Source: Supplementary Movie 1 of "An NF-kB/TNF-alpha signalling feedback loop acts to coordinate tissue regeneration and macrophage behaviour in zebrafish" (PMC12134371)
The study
The authors cut the tailfin of living zebrafish larvae, film the macrophages that respond, and test what NF-kB and TNF-alpha signalling do in macrophage behaviour and fin regeneration.

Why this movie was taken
It is part of the basic description of the injury response, with no drug treatment mentioned. The larva (3 days post-fertilisation according to the results; the methods say injuries were done at 2 days) is anaesthetised and held in agarose. Magenta marks macrophages (fms:gal4; UAS:NfsB-mCherry). Green is NFKB:EGFP, a transgenic reporter of NF-kB activity, which is not restricted to macrophages. Single panel, injury at the bottom. The printed clock is in minutes and runs from 0 to 221 over 52 frames, about 4.3 min apart if evenly spaced; the delay between the cut and the first frame is not stated for this movie. Scale bar 50 µm.

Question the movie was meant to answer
Is the NF-kB reporter active in macrophages responding to a tailfin injury, and if so, when and where relative to the wound?

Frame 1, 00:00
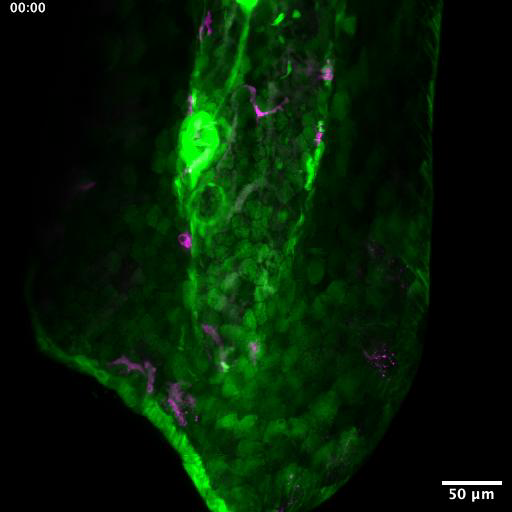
The larval tail is a thin epidermal fin fold around a central axis of notochord, muscle, nerve and vessels. Resident macrophages patrol it, and in other larval fin wounds damage signals draw them to the cut, where they clear debris and help regulate regrowth. NF-kB is a transcription factor released into the nucleus by danger and cytokine signals, including TNF-alpha. Because EGFP must be made and mature, and then persists, the reporter shows NF-kB activity from the recent past. The experiment asks whether macrophages that reach the wound switch it on.

Macrophages have already reached the wound region: two elongated, mCherry-positive cells lie just inside the obliquely cut margin, while others remain along the trunk, branched or rounded. Those at the margin show little evident EGFP, so their NF-kB is either inactive or too recently activated to show. A few trunk macrophages, and one near the axis tip, overlap with EGFP, but cells stacked in depth could produce this.

Reporter signal is already strong in other tissues. The epithelium along the cut edge is bright, fin epidermal cells are dimmer and patchy, and the compact bright organ beside the axis is probably a lateral-line neuromast, known to express this reporter without injury. The speckled mCherry cell in the far fin may be a fragmenting macrophage or a pigment cell, since fms also marks xanthophores.

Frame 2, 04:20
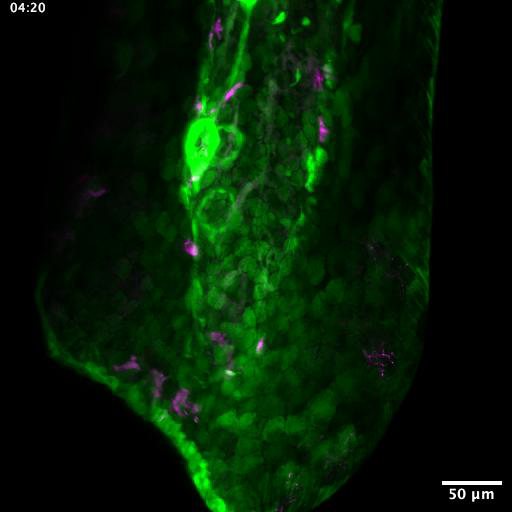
The macrophages are actively remodelling, but movement differs with position and is not yet a general advance on the wound. In the trunk, the branched macrophage appears to have lost its forked side arm and moved some 30 µm toward the neuromast as a single elongated cell, about 7 µm/min if it is the same cell. At the cut, macrophages stay put: the bent cell now resolves into two bodies, probably two touching cells separating, and its neighbour has become more compact. They may be probing or engulfing debris, but no cargo is visible.

Two trunk macrophages now lie apart from the EGFP they overlapped, so that signal probably belonged to neighbouring cells. Of the wound-edge macrophages, the outermost shows faint EGFP filling its own outline over dim fin, so low reporter may already be present there. Four minutes is too short to make new reporter, so any such signal reflects NF-kB activity from before filming. The compact cell near the axis tip has a pale core that may be genuine overlap.

One side of the fin and the axis shifted together, through contraction or settling in agarose, so small displacements there are not migration.

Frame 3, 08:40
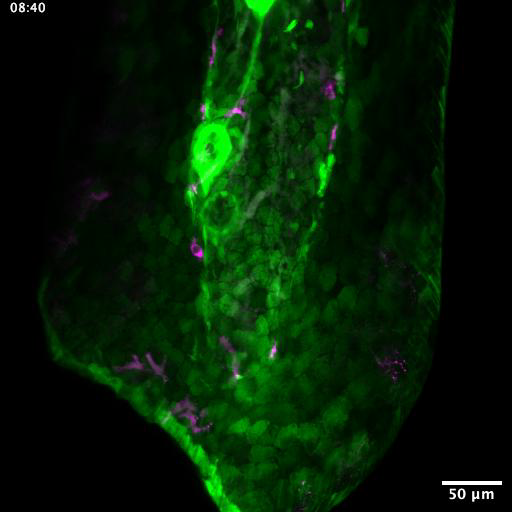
The macrophages keep changing shape more than they advance. At the cut, the pair that seemed to be separating now clearly behaves as two cells: one has withdrawn about 20 µm from the margin and forked beside its neighbour, while the third cell remains near the edge, spread and irregular. This suggests local searching by actin-driven protrusions, with no sign of the cells being held at the wound. In the trunk, the macrophage that had become a single elongated cell has branched again just above the neuromast, so the streamlined form was a brief travelling phase.

Both cells of the wound-side pair carry faint EGFP in the shape of their own bodies, brighter than the dim fin they lie over. Since they sit inside the bright margin rather than on it, low NF-kB reporter within them is the better reading. It is already there less than 9 min into filming, so it was probably made before the first frame.

The rounded trunk macrophage now has a dark centre, either its nucleus or a large phagosome, and has lost its pale edge, suggesting that edge was overlap with neighbouring EGFP. The compact cell near the axis tip keeps its pale core as the tissue shifts, strengthening the case for reporter within it.

The tail has shifted sideways by about 10 µm, so the common displacement is not migration.

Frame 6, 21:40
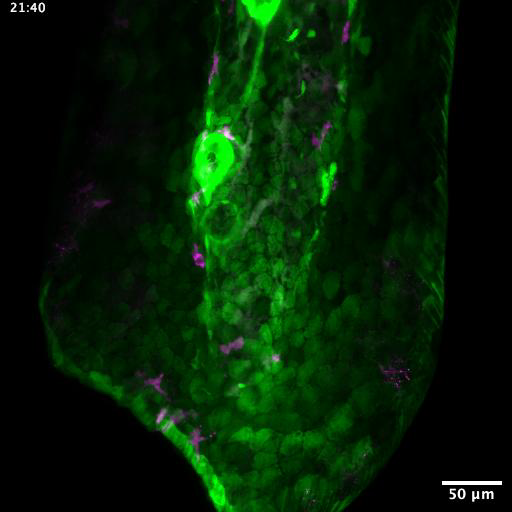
Macrophages now make net progress, both along the axis and at the cut. On the side of the axis opposite the neuromast, two trunk cells have moved roughly 35 µm toward the wound, about 2.7 µm/min after allowing for the ~7 µm slide of the axis. One has forked, and the other has slipped partly behind the elongated EGFP-positive cell. This distal bias fits guidance by wound signals, but they may simply be following the tissue border.

At the cut, the forked macrophage has probably crossed 30–40 µm to press as a bar against the marginal epithelium, while its partner follows more slowly along the edge. EGFP moved with this pair: it left the places they vacated at 13:00–17:20 and appeared where they went, so part of it is theirs. The bar's extra whiteness now can come from the bright epithelium it touches. The branched trunk macrophage has flattened over the neuromast's edge, so recruitment is not exclusive to the wound.

The long macrophage near the axis tip has retracted, leaving its EGFP spot behind, so that signal belonged to another cell. The compact cell's EGFP now lies partly beside its mCherry, weakening the earlier case for reporter within it.

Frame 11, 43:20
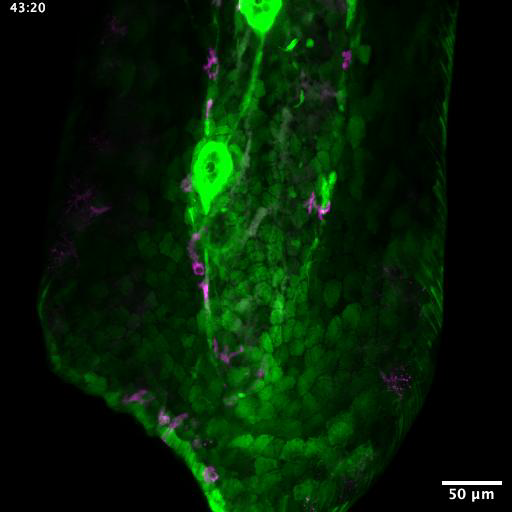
Macrophages are now being recruited along the trunk: they use the border of the axis as a track and move in fast runs separated by pauses. The cell on the neuromast rounded its flank, then probably became the elongated cell that ran down the border past the stationary rounded macrophage. It covered about 125 µm at roughly 6 µm/min on average, peaking near 10, then paused. Its neuromast visit was thus a stopover, which weakens my earlier reading of local recruitment there. Others follow from farther up, consistent with a wound attractant, though the border itself may channel them.

On the opposite side, two macrophages have stalled at the elongated EGFP-positive cell, one cupping its tip; this could be inspection or early engulfment.

At the cut, the bar-shaped macrophage pressed to the margin has rounded up. EGFP follows its changing outline on the inner side of the epithelium, so it is a good candidate for NF-kB reporter of its own. Its partner flattened along the margin with little EGFP. A third cell slid some 25 µm along the margin and rounded up, but lies over the brightest epithelium, so its pale rim cannot be assigned. The compact axis-tip cell has lost its pale core, so that EGFP was probably a neighbour's.

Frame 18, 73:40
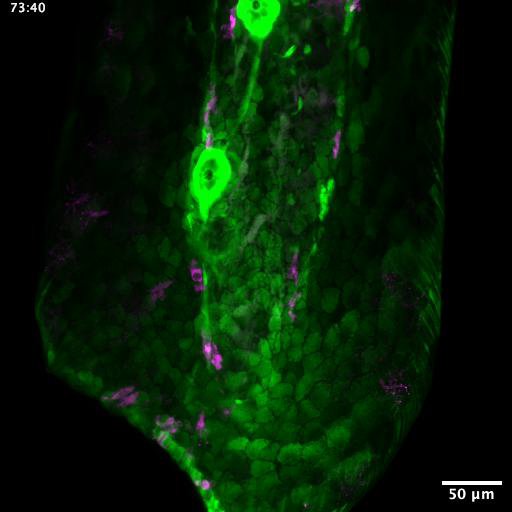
Recruitment now reaches the wound itself, as macrophages leave the axis border and cross the open fin fold. One detached near the stationary rounded macrophage and travelled about 100 µm to the margin in some 20 min (4–5 µm/min), joining a cell already there, while a second follows the same way. Leaving the border for the cut suggests wound attractant guidance, so the border is a route they can abandon.

The fast runner of the earlier interval covered another 50 µm, then settled against the axis-tip macrophage. Another macrophage slid around the tip and headed for the cut, leaving the EGFP spot behind. On the opposite side, both stalled macrophages moved on 50–80 µm; the elongated EGFP-positive cell looks intact, so inspection fits better than engulfment.

NF-kB reporter now separates early from late cells. The macrophage that rounded up at the margin changes from C-shape to bar between 52:00 and 56:20, and its EGFP changes shape with it, so the reporter is inside it. The newcomers, though similarly bright in mCherry, cross dim fin with almost no EGFP of their own. Strong reporter therefore does not precede arrival. Meanwhile the marginal epithelium is losing signal, its bright band about half as wide as at the start.

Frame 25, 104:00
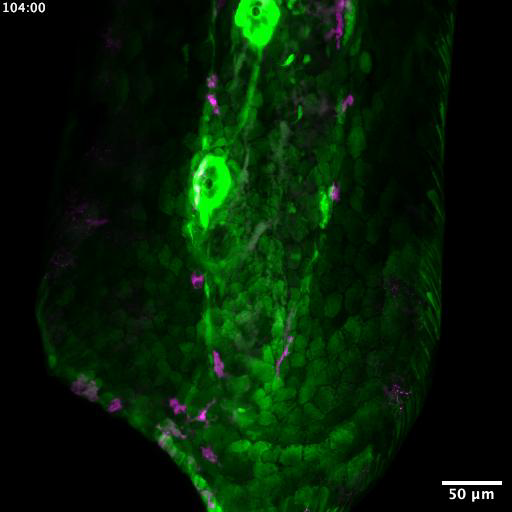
The wound is now gathering macrophages: five to seven lie at or just behind the cut. A cell crossing the open fin covered 75–80 µm in about 9 min, roughly 9 µm/min, then slowed at the margin. Another peeled away from the stationary rounded macrophage and followed, while one of the pair at the axis tip probably left too, since a branched cell then appeared between tip and cut. Repeated arrivals by different routes strengthen the case for a wound attractant. On the opposite border, macrophages advance more slowly, one stretching thinly toward the tip.

The cluster just inside the margin still contains a macrophage whose EGFP fits its outline, while the cells arriving around it remain mCherry-only. A margin cell at the outer corner is also pale, but its EGFP does not follow its shape closely, so overlying epithelium may explain it. NF-kB reporter in wound macrophages is thus real but confined to a few. The marginal epithelium has dimmed by about a third since the start, so its NF-kB activity is probably falling, although thinning or tilting of the edge could contribute. Another macrophage has lain along the neuromast for 20 min, its whitening explained by that organ's EGFP.

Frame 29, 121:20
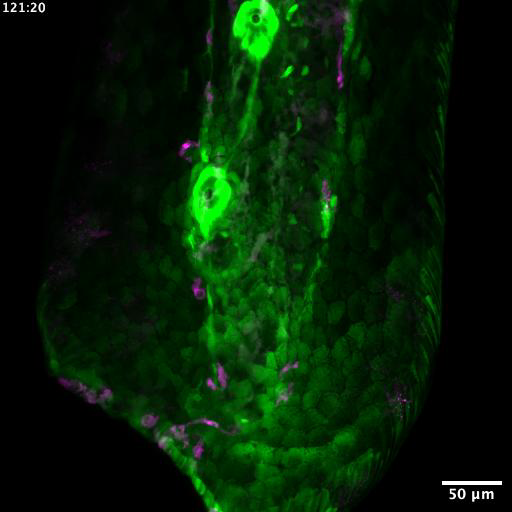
Macrophages are now settling at the wound rather than just arriving. One from just behind the cut crossed about 25 µm to the margin by 112:40 and rounded up, while the outer-corner pair drew together along the edge. Between axis tip and cut, the branched cell extended a thin process tens of µm long, consistent with local searching.

Recruitment upstream is less direct. One macrophage left the border above the neuromast, ventured some 30 µm into the fin, branched, then returned, so probing is not strictly wound-directed. The neuromast visitor slipped off distally, another stopover. Opposite, a macrophage travelled about 65 µm at roughly 4 µm/min and now overlaps the elongated EGFP-positive cell. Two bodies at the axis tip weaken my inference that one had left.

The newly rounded cell has little EGFP of its own and has probably arrived too recently for newly induced reporter. Beside it, at the same margin, a cluster macrophage is clearly paler, so NF-kB state differs between neighbours sharing one wound environment. Part of the corner group is mCherry-dominated, and its pale patches do not follow the cells' outlines, so overlap with epithelium remains likely there.

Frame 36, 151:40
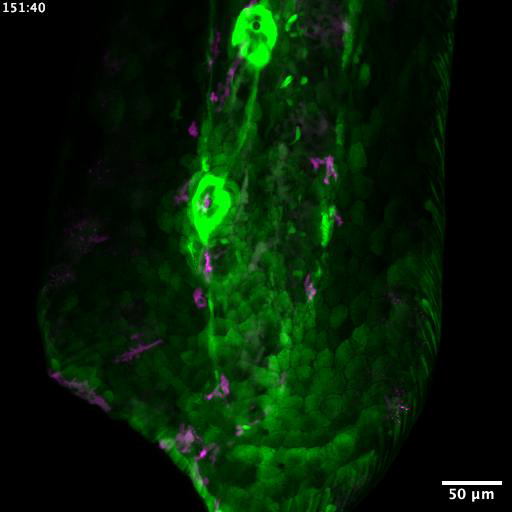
Recruitment continues as a relay: new macrophages enter from up the trunk as those ahead leave the border. Two or more ran onto the neuromast. One emerged distally, while mCherry appeared at the organ's centre by 138:40 and stayed. In other work macrophages enter neuromasts to clear dying hair cells (PMC7820375); here the cell may simply lie over it. Last note's excursion was probably a detour, as that cell rejoined this stream.

Near the stationary rounded macrophage, another left the border around 143:00 and crossed about 55 µm of fin at 6–7 µm/min, stretching toward the outer corner, with no EGFP of its own. Opposite, a macrophage paused until 138:40, then ran about 60 µm. The one over the elongated EGFP-positive cell moved off without evident EGFP, so their overlap was superposition.

At the cut, corner macrophages flattened and the rounded cell probably slid about 30 µm into a cluster. Around 134:20–138:40 a macrophage in this cluster stood clear of the margin with EGFP filling its outline, while the rounded cell next to it, over equally bright tissue, had none. That contrast makes NF-kB reporter within the cluster cell more likely than overlying epithelium, and shows that lying at the margin does not quickly switch every macrophage on.

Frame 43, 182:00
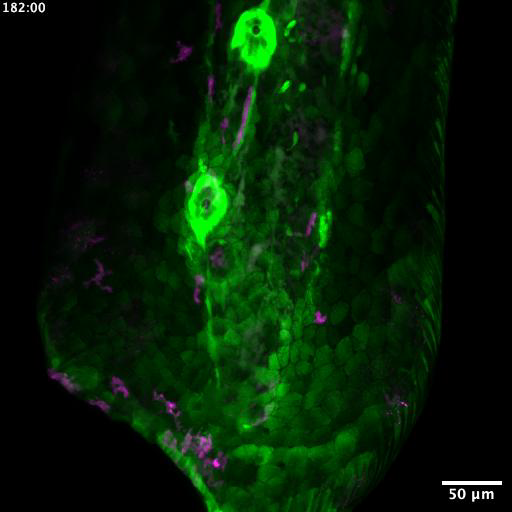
The wound now holds its largest macrophage gathering, about eight, and cells there redistribute along the cut. The runner below the neuromast passed the stationary rounded macrophage, peaked near 12 µm/min along the border, crossed the EGFP spot without taking it, and reached the cluster by 182:00, some 165 µm in 30 min. The axis-tip cell joined the cluster before it. The fin-crossing cell reached the outer corner, while others stretched or slid between corner and cluster, suggesting patrol rather than anchoring.

Another left the neuromast's flank, crossed about 65 µm of fin sideways, then branched and turned woundward, an indirect route. The rounded macrophage has elongated, so it was resting, not fixed. mCherry in the neuromast's centre has faded, favouring a transient visitor. Upstream, a macrophage lies stretched along the EGFP strand between neuromasts, probably using it as a track.

One cluster cell was pale within its outline around 164:40, and a macrophage that slid along the cut from the corner side now carries EGFP that fits its shape over dim fin. Both had been at the wound, whereas the newest arrival is mCherry-dominated, as NF-kB activation after arrival predicts. Most corner cells remain mCherry-dominated, so the response is uneven.

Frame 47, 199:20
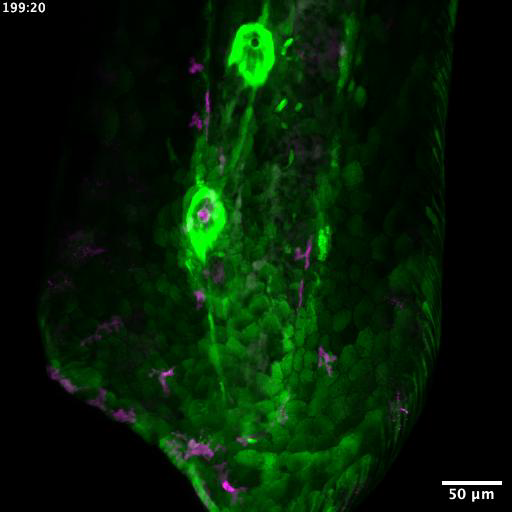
Macrophages respond both to the neuromast and to the wound. The cell stretched along the EGFP strand ran about 35 µm, paused at the organ's edge while mCherry appeared inside, then drew in by 195:00 and rounded up at its centre. This favours true entry over the passive overlap I had allowed, possibly to clear a dying hair cell, though depth is unresolved. The strand kept its EGFP, so that signal is not the macrophage's.

At the wound, cells patrol as they gather. The strongly mCherry-positive cluster cell stretched toward the axis tip, then returned to the margin and rounded. One neighbour withdrew about 20 µm and branched, while another joined the row along the cut. The macrophage crossing the fin from the neuromast's flank advanced some 40 µm woundward. The axis itself slid about 10 µm, inflating trunk displacements.

The withdrawn cell gives the clearest NF-kB reading: it lies over dim fin, away from the bright margin, yet EGFP fills its outline and moves with it, so reporter made by a wound macrophage persists after it steps back. The cell from the neuromast's flank has not reached the cut and shows only a fainter EGFP excess, while the row along the margin stays mCherry-dominated.

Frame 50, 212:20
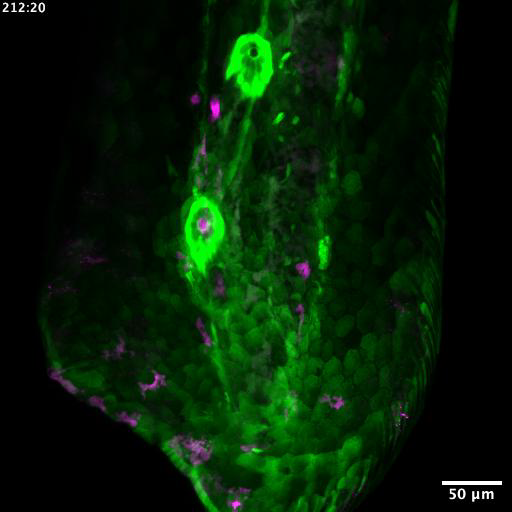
Recruitment is still being fed from up the trunk more than three hours into filming, while macrophages already at the wound mostly hold position. A brightly mCherry-positive newcomer ran down the axis border past the upper neuromast, accelerating to roughly 12 µm/min after allowing for the axis sliding some 7 µm. Ahead of it, one macrophage rounded up and others paused, stretched thin, so traffic here remains stop-and-go. Beyond the lower neuromast, another lengthened and advanced woundward.

The macrophage at that neuromast's centre moved with the organ and stayed rounded, strengthening the case for entry; a second slipped off its flank.

In the open fin, the withdrawn macrophage stretched into a strand about 50 µm long, curled, then branched again with little net advance, consistent with searching. The row at the cut barely moved.

The newcomer carries no evident EGFP, whereas the withdrawn macrophage keeps its EGFP through every change of shape over dim fin. The margin row shows almost no EGFP despite long residence, so NF-kB activation is uneven between wound macrophages rather than an automatic result of reaching the cut. The cluster is pale too, but there cells and bright epithelium overlap too closely to assign.

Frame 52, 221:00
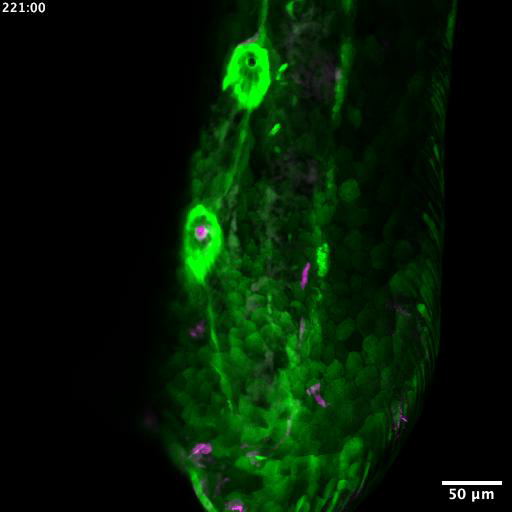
Up to 216:40 macrophages keep patrolling. In the open fin, the excursion cell moved about 30 µm (6–7 µm/min) to its stretched neighbour and spread, while the row at the cut held position. The fast newcomer slowed to roughly 1 µm/min, another stop-and-go pause. At 221:00 fin epithelium, margin and macrophages vanish together along that flank, so this tissue probably left the imaged volume; the macrophages need not have left.

Opposite, the macrophage beside the elongated EGFP-positive cell stretched without advancing, while a fin cell forked and moved about 15 µm toward the axis. A thin process now curves around the axis tip, probably a macrophage searching or crossing.

The neuromast keeps its central mCherry although neighbouring border cells are lost, supporting shared depth and true entry.

At 216:40 the withdrawn macrophage still shows EGFP in its outline, while margin-row cells are mCherry-dominated. The remaining cluster cell at 221:00 is clearly mCherry-positive with a pale part that cannot be separated from epithelium. The movie thus ends with NF-kB reporter in a minority of wound macrophages, much weaker than in epithelium and neuromasts.

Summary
A cut larval fin sends out damage signals that, in other larval wounds, recruit macrophages; those expressing TNF-alpha support regrowth (PMC5596562). Here about three mCherry-positive macrophages were already near the cut at 00:00, and more followed from the trunk. They ran along the axis border in bursts, some peaking near 10–12 µm/min, paused, then often crossed the open fin (43:20–104:00). About five to seven had gathered by 104:00 and about eight by 182:00. Their convergence by several routes fits an attractant from the wound. Once there, they rounded, spread and patrolled rather than anchoring. Opposite, macrophages advanced more slowly. Some visited a neuromast, and one settled at its centre from about 195:00. The axis itself slid about 65 µm toward the cut over the movie, so part of the trunk displacement is passive.

NF-kB reporter was strong in marginal epithelium and neuromasts from the start, and patchy in fin epidermis. The marginal signal fell by about a third by 104:00, then levelled off. At 221:00 much of the wounded flank left the imaged volume, so that last frame cannot show macrophages dispersing.

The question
Yes, in a minority of macrophages and at modest strength. Two of the early wound macrophages already carried faint EGFP in their own outlines by 08:40. One at the margin was clear at 47:40–56:20, when its EGFP changed shape and moved with it. A cluster cell (134:20–138:40) and a cell that had patrolled the cut and withdrew over dim fin (182:00–216:40) also carried their own EGFP. Newcomers crossing the same fin (56:20–151:40), with similar mCherry, had almost none, so strong reporter does not precede arrival. Activation is uneven: margin-row and many corner macrophages stayed mCherry-dominated. Onset is unresolved, because the first positive cells were positive within minutes of filming, the delay after injury is unknown, EGFP appears late and persists, and no single cell was followed from negative to positive. Other apparent double-positive cells, near the axis tip and elongated EGFP-positive cell, were superposition.

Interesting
1. A macrophage probably entered a neuromast (195:00–221:00). It rounded at the organ's centre and moved with it. In other work macrophages enter neuromasts within about 20 min of hair-cell injury and engulf debris (PMC7820375); no dying cell is labelled here. Confidence is moderate; depth is unresolved. Test with optical sections, a hair-cell label and a cell-death marker, comparing uncut larvae.

2. Macrophages used the axis border, and one ran along the EGFP-positive strand between neuromasts (182:00–195:00). The strand is probably interneuromast cells, on which macrophages are known to crawl in injured lateral lines (PMC9285731). Border use is clear; active guidance is uncertain. Test by labelling vessels, nerves and lateral-line cells, then ablating each and tracking macrophages.

3. Marginal epithelium was brightest at 00:00, before most macrophages arrived, and its bright band narrowed from about 14 to 6 µm by 104:00 while they accumulated. Epithelial NF-kB therefore need not depend on later recruits, and may be an early, declining response. Confidence is moderate, because edge tilt, thinning or focus could contribute. Test by filming from before the cut, with a short-lived reporter and with macrophages ablated.

